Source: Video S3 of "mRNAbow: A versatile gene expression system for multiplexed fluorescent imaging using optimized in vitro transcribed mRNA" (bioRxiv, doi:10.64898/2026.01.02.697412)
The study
The authors make synthetic messenger RNAs with different caps and modified bases, deliver them to cultured cells, tissue slices and embryos, and test how well they express fluorescent markers and biosensors.

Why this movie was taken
It is part of a test of single reporter mRNAs in living primary cells. Hippocampal neurons from newborn (P0) Sprague-Dawley rats were transfected, using a lipid reagent, with capped (CleanCap M6), 5-methylcytidine-modified mRNA encoding EB3-mStayGold. EB3 is a protein that binds the plus ends of microtubules and is a classic marker for microtubule growth; mStayGold is its fluorescent tag. No drug or other treatment is described. There is one panel and one marker; the purple-to-yellow colouring appears to be a display scale for brightness, although the paper does not state this. Frames are 2.4 s apart, and the printed clock runs from 0.0 to 79.9 s. Scale bar 10 µm.

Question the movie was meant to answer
Where in the neuron does the EB3 signal appear when it is expressed from synthetic mRNA, and how does it behave over time?

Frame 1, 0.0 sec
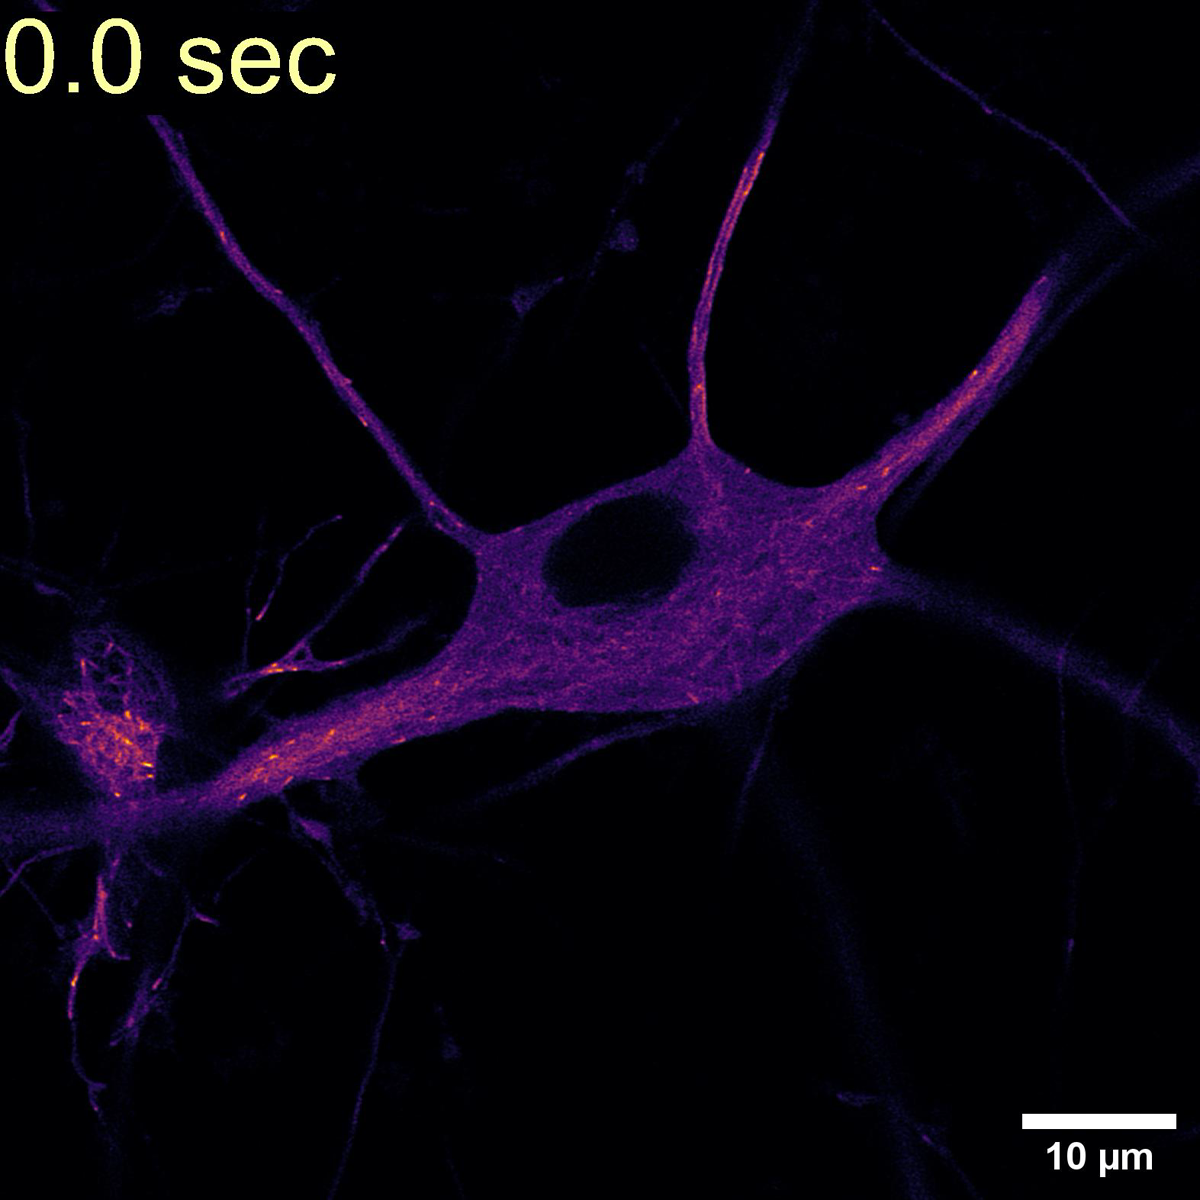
This hippocampal neuron has translated the synthetic mRNA into EB3-mStayGold, which marks the growing ends of its microtubules. From other work, EB3 recognises the GTP-like cap of freshly added tubulin and falls off as that lattice matures, so each growing plus end carries a short comet that vanishes when growth stops. Neurons depend on this turnover to renew the tracks that carry cargo into their processes. In axons, plus ends point mostly outward, whereas in dendrites polarity is mixed, so comet direction can help tell the processes apart.

The cell is already expressing well. EB3 fills the cytoplasm of the soma and is excluded from the nucleus, which stays dark. Over this soluble pool lie short bright dashes, probably comets, aligned with the long axis of the thick process and the thinner neurites, as expected where microtubules run in parallel bundles. Fainter continuous streaks along these processes suggest some EB3 also binds the older lattice, which happens at higher expression. Beside the thick process, a small neighbouring structure, perhaps a flattened cell or a growth cone, holds a criss-crossing, looped microtubule network with many bright dashes. A single frame cannot show growth; the coming frames will test whether these dashes move, and which way.

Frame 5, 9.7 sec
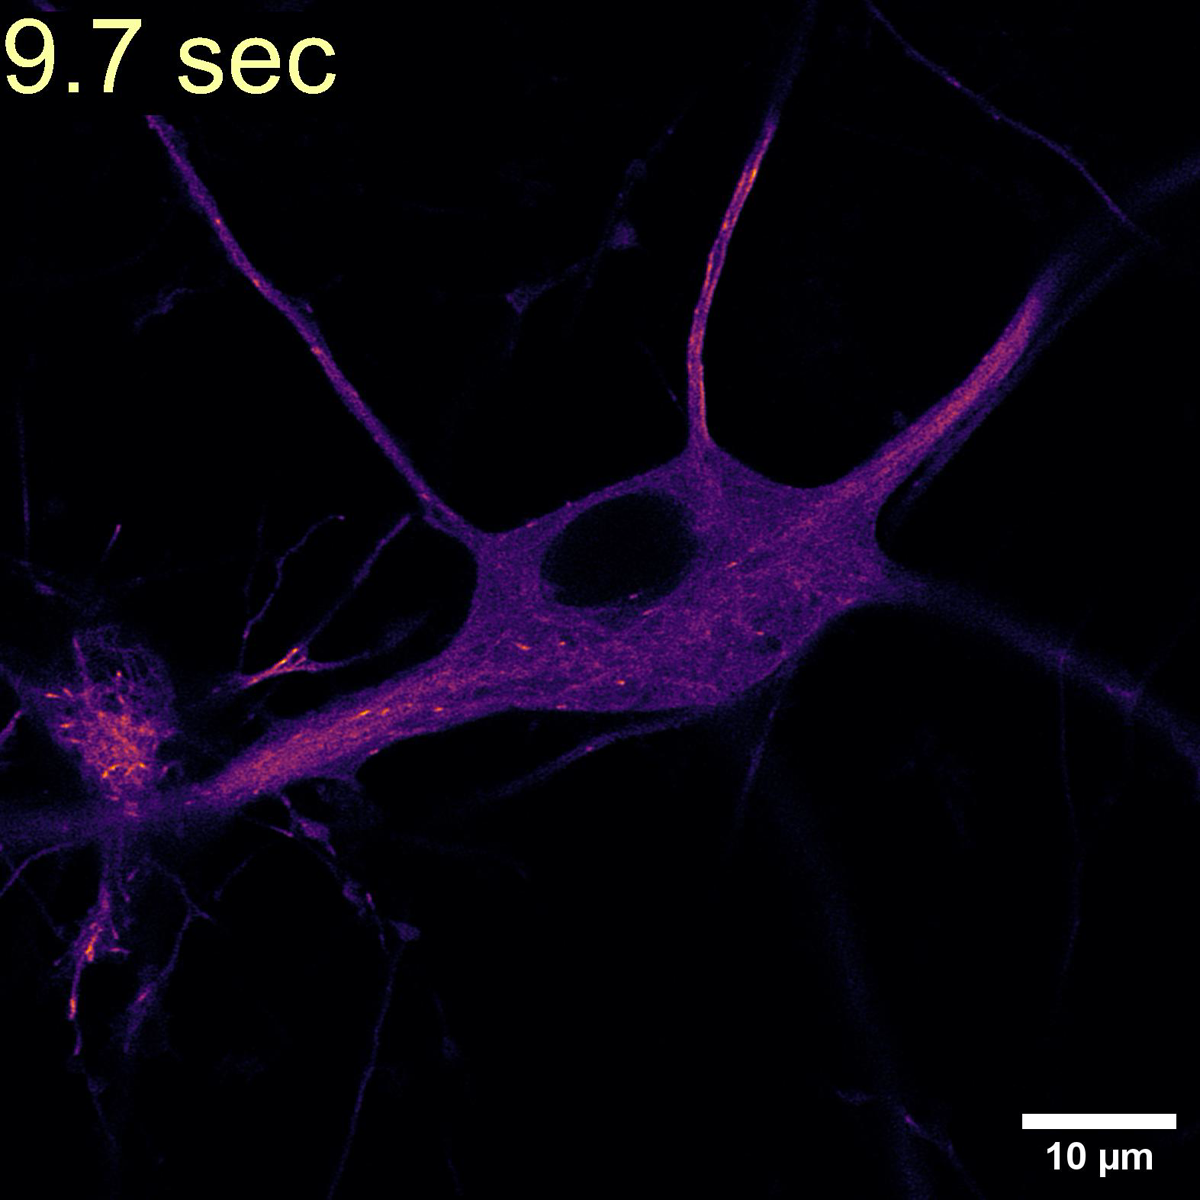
The neuron's microtubules are growing: the dashes of EB3 shift stepwise along their own axes while the cell itself barely moves, so they are comets on polymerising plus ends. One comet in the thick process moves about 2.5 µm toward the soma (roughly 0.25 µm/s), and another in a thin process below the neighbouring structure moves away from that structure at nearly 0.2 µm/s. Both rates fit EB3 comets in other neurons. A plus end growing toward the soma means at least one microtubule here has its minus end outward, which favours a dendrite, though one track is weak evidence.

In the neighbouring structure, several comets advance toward its edge, so microtubules are exploring its periphery, as they do in growth cones and flattened cells. In the soma, distinct comets now stand out beside and below the nucleus, pointing in different directions. These may be newly growing ends, or ends that entered the focal plane. The nucleus still excludes EB3.

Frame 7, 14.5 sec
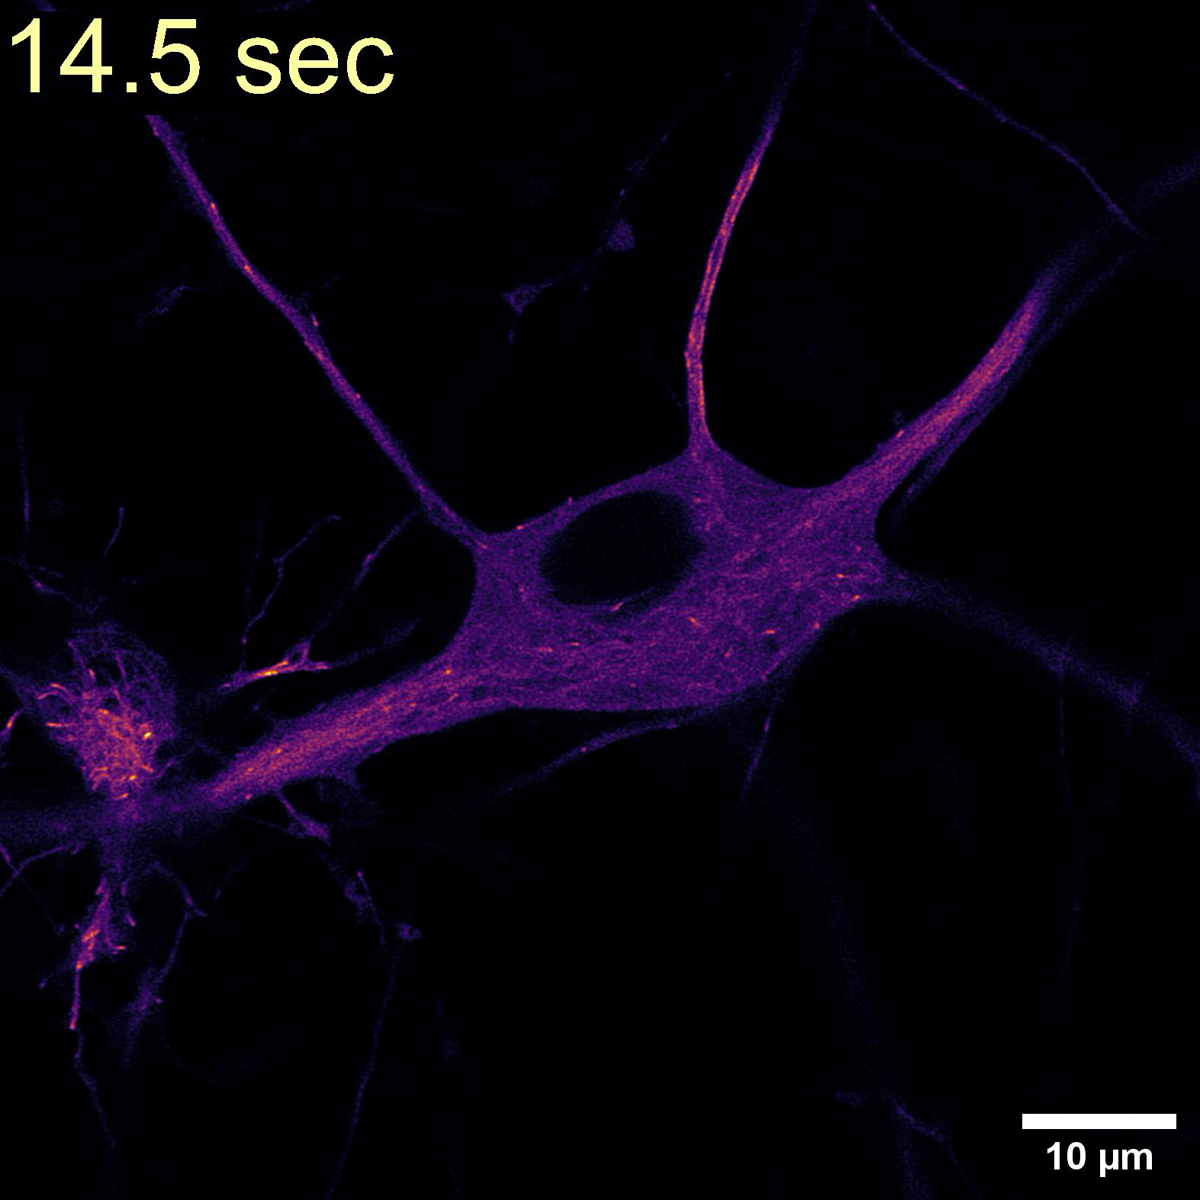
The neuron keeps adding tubulin at many separate plus ends; some comets fade within seconds, while others persist through the interval. In the soma, one comet skirts the lower edge of the nucleus, covering about 1.4 µm in 4.8 s (nearly 0.3 µm/s), so the nucleus probably acts as an obstacle that microtubules grow around. New comets appear deeper in the cytoplasm and near the base of the process on the side away from the neighbouring structure, while the brightest ones in the thick process have dimmed or gone. Those microtubules may have stopped growing and lost their EB3 caps, but a slight focus change could also hide them.

In the long thin neurite that leaves the soma next to the small branched neurite, two comets advance away from the soma at roughly 0.2 µm/s, while a third, which has moved the other way since the start, creeps toward the soma at about 0.1-0.15 µm/s. Plus ends therefore point both ways in this neurite, which favours a dendrite over an axon. Below the neighbouring structure, the outward comet continues along its process. At that structure's edge, some EB3 tracks curve, suggesting that its microtubules bend there.

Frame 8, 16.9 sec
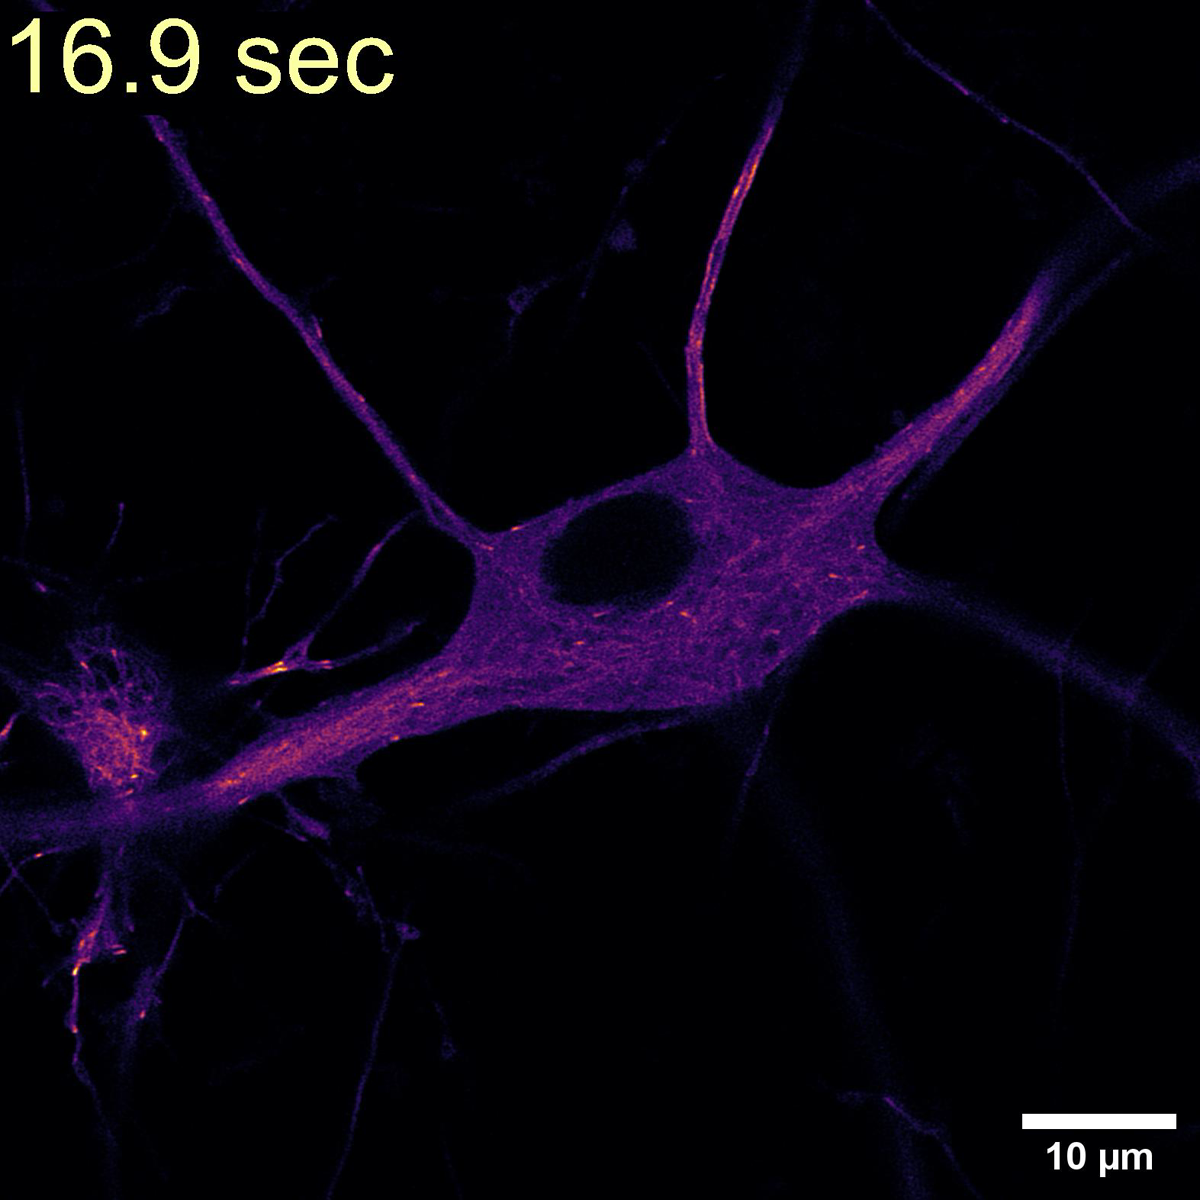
Microtubules keep growing across the neuron, and the comets in the thick process now seem to point both ways. One EB3 comet along its lower edge shifts about 0.5 µm away from the soma (roughly 0.2 µm/s), opposite to the inward comet seen earlier. This modestly strengthens the case for a dendrite, although a single step could mismatch two comets.

In the small branched neurite beside this process, two comets advance together toward its fork at about 0.25-0.35 µm/s, so at least these microtubules share an orientation.

In the neighbouring structure, two comets move outward, while others at its edge have faded, probably because those ends stopped growing or left the focal plane. Several bright spots near its base barely shift and may be paused ends or EB3 clusters. Below it, a second comet enters the thin process behind the leading one, which has slowed near its previous position, so successive plus ends are using the same narrow path.

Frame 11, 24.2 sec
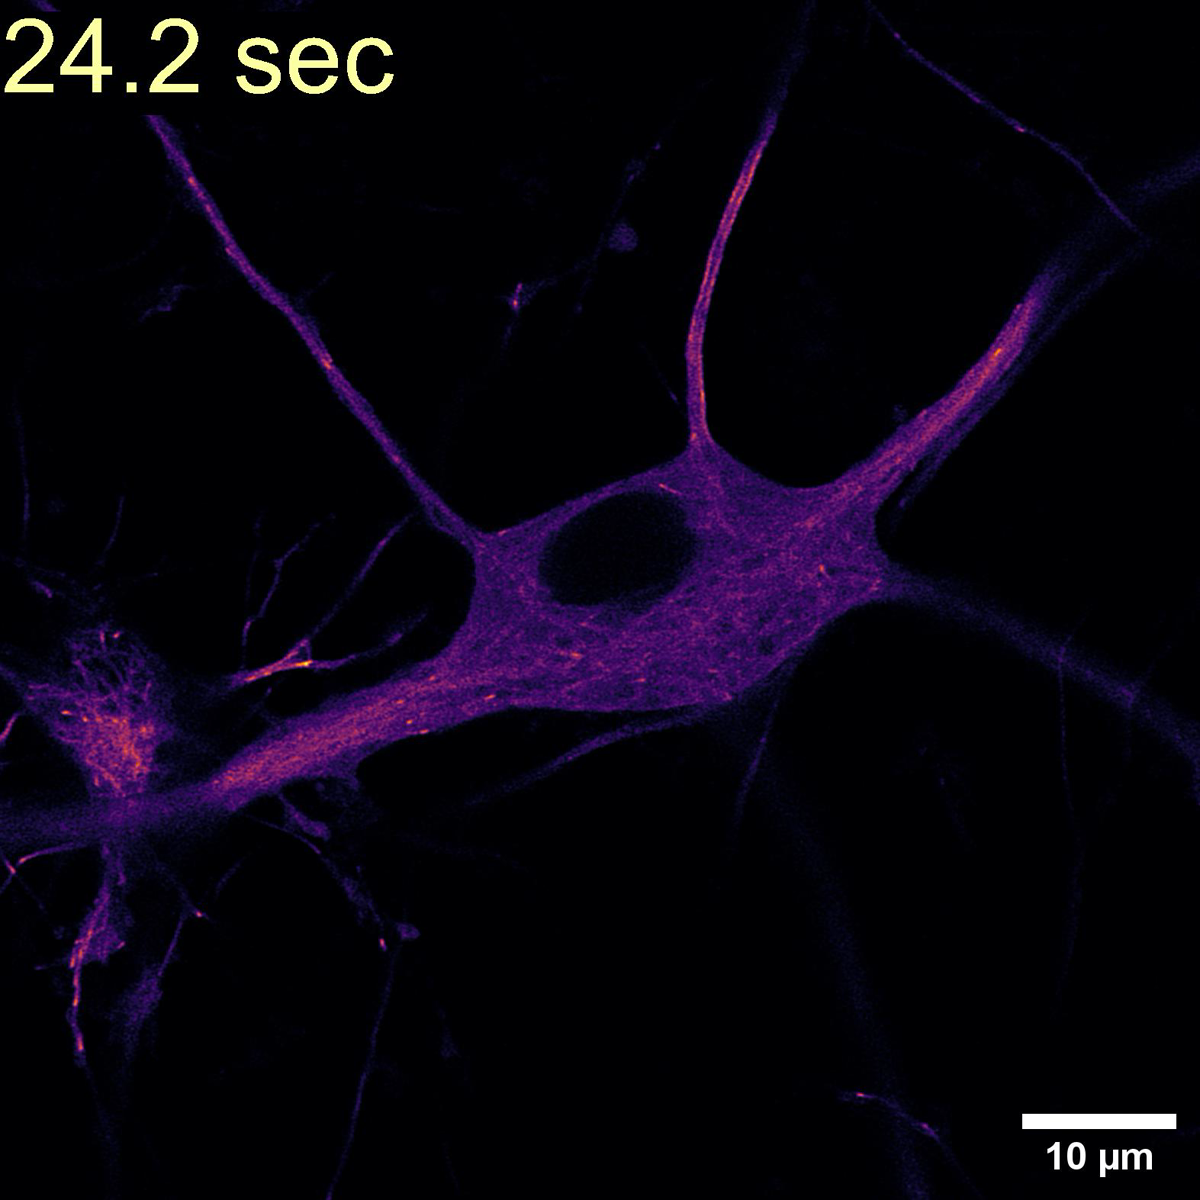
The neuron's microtubules keep extending, and several comets can now be followed through consecutive steps. In the thick process, one EB3 comet on the lower edge advances about 1.8 µm toward the soma in 7.3 s (about 0.25 µm/s), and another nearer the soma also moves inward. This strengthens the evidence for minus-end-out microtubules and so for a dendrite. Farther out on the same edge, the comet I saw step outward had been moving that way since about 9.7 s and takes another small step before fading. It is therefore better read as a real outward run than as a mismatch, and plus ends probably grow both ways here.

In the small branched neurite, the bright comet reaches the fork and appears to enter the branch running alongside the thick process. Below the neighbouring structure, the second comet (nearly 0.3 µm/s) gains on the slower leader (about 0.15-0.2 µm/s), so plus ends on the same path grow at different rates.

At the structure's edge, a comet advances about 1 µm outward. The bright spots near its base have largely faded, which argues against long-lived EB3 clusters and fits ends that stopped growing or left focus.

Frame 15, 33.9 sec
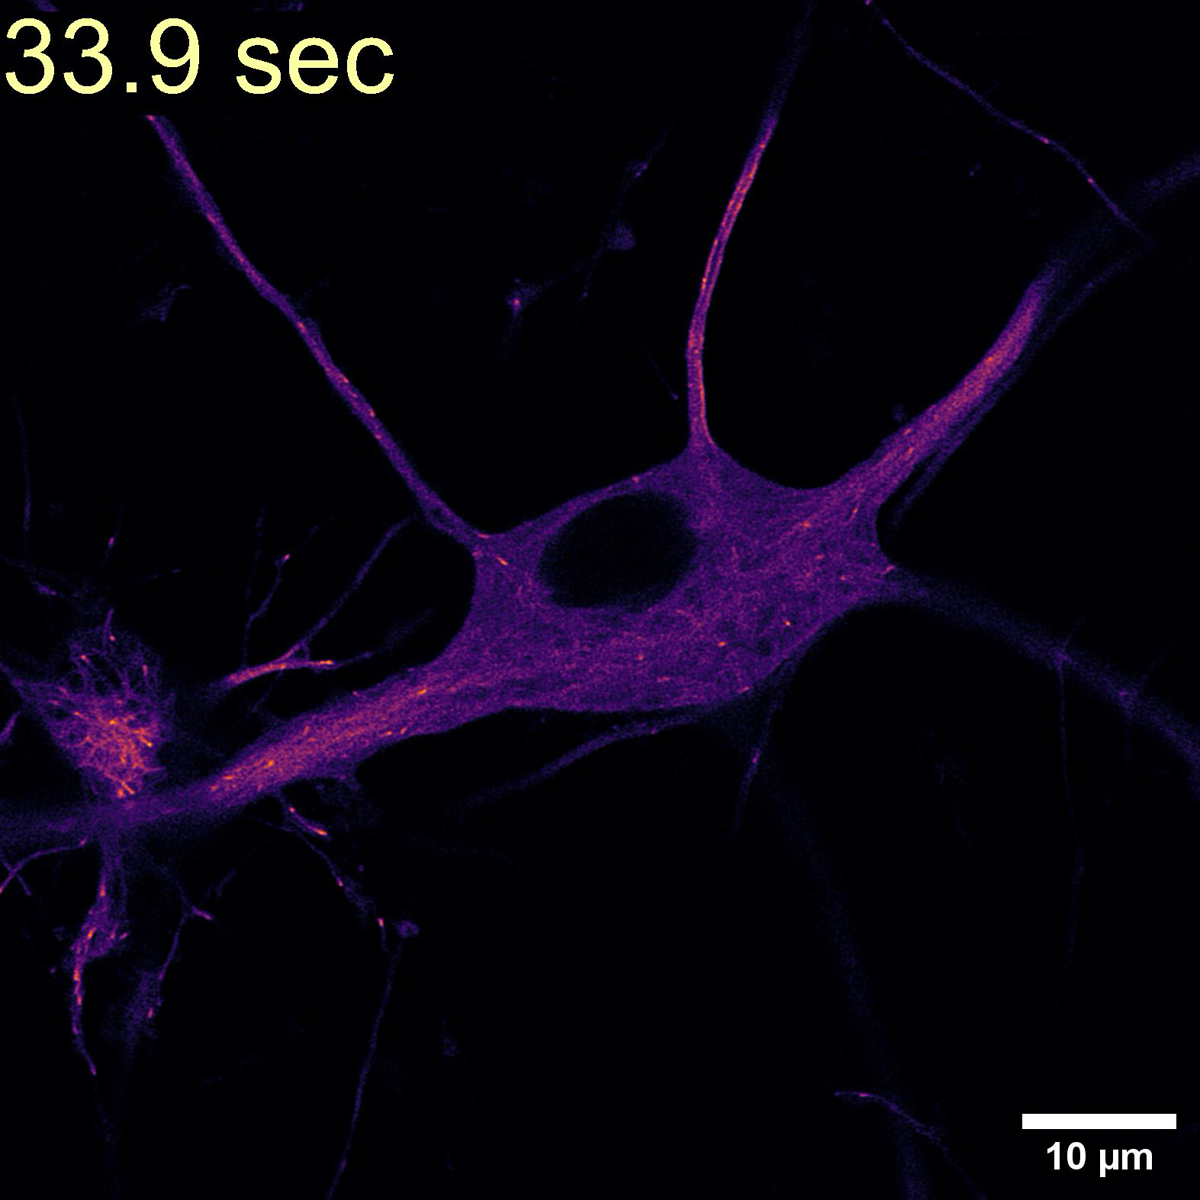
The neuron keeps renewing its microtubules, and growth now reaches several of its finest processes. In the small branched neurite, a plus end has entered the branch beside the thick process and moves about 1.6 µm along it in 9.7 s. At nearly 0.2 µm/s this is slower than its approach to the fork, so growth rate can change within one run.

In the thick process, another EB3 comet heads toward the soma at about 0.2 µm/s, again showing minus-end-out microtubules. Among the fine processes below it, one comet runs through a short swelling on the thick process and another travels about 2.5 µm outward along a thin strand, while a third farther out climbs back at about 0.15 µm/s. The returning comet is on a separate strand, which lies beside the outward one and ends freely near it. The opposing directions therefore probably belong to two neurites that meet, each growing toward its own end, and are not evidence of mixed polarity in one process.

At the neighbouring structure's edge, a microtubule pushes about 1 µm outward into a fine projection, so plus ends probe beyond the dense network. EB3 spots have reappeared near its base, fitting repeated bouts of growth or ends returning to focus. More comets follow the leader down the process below it.

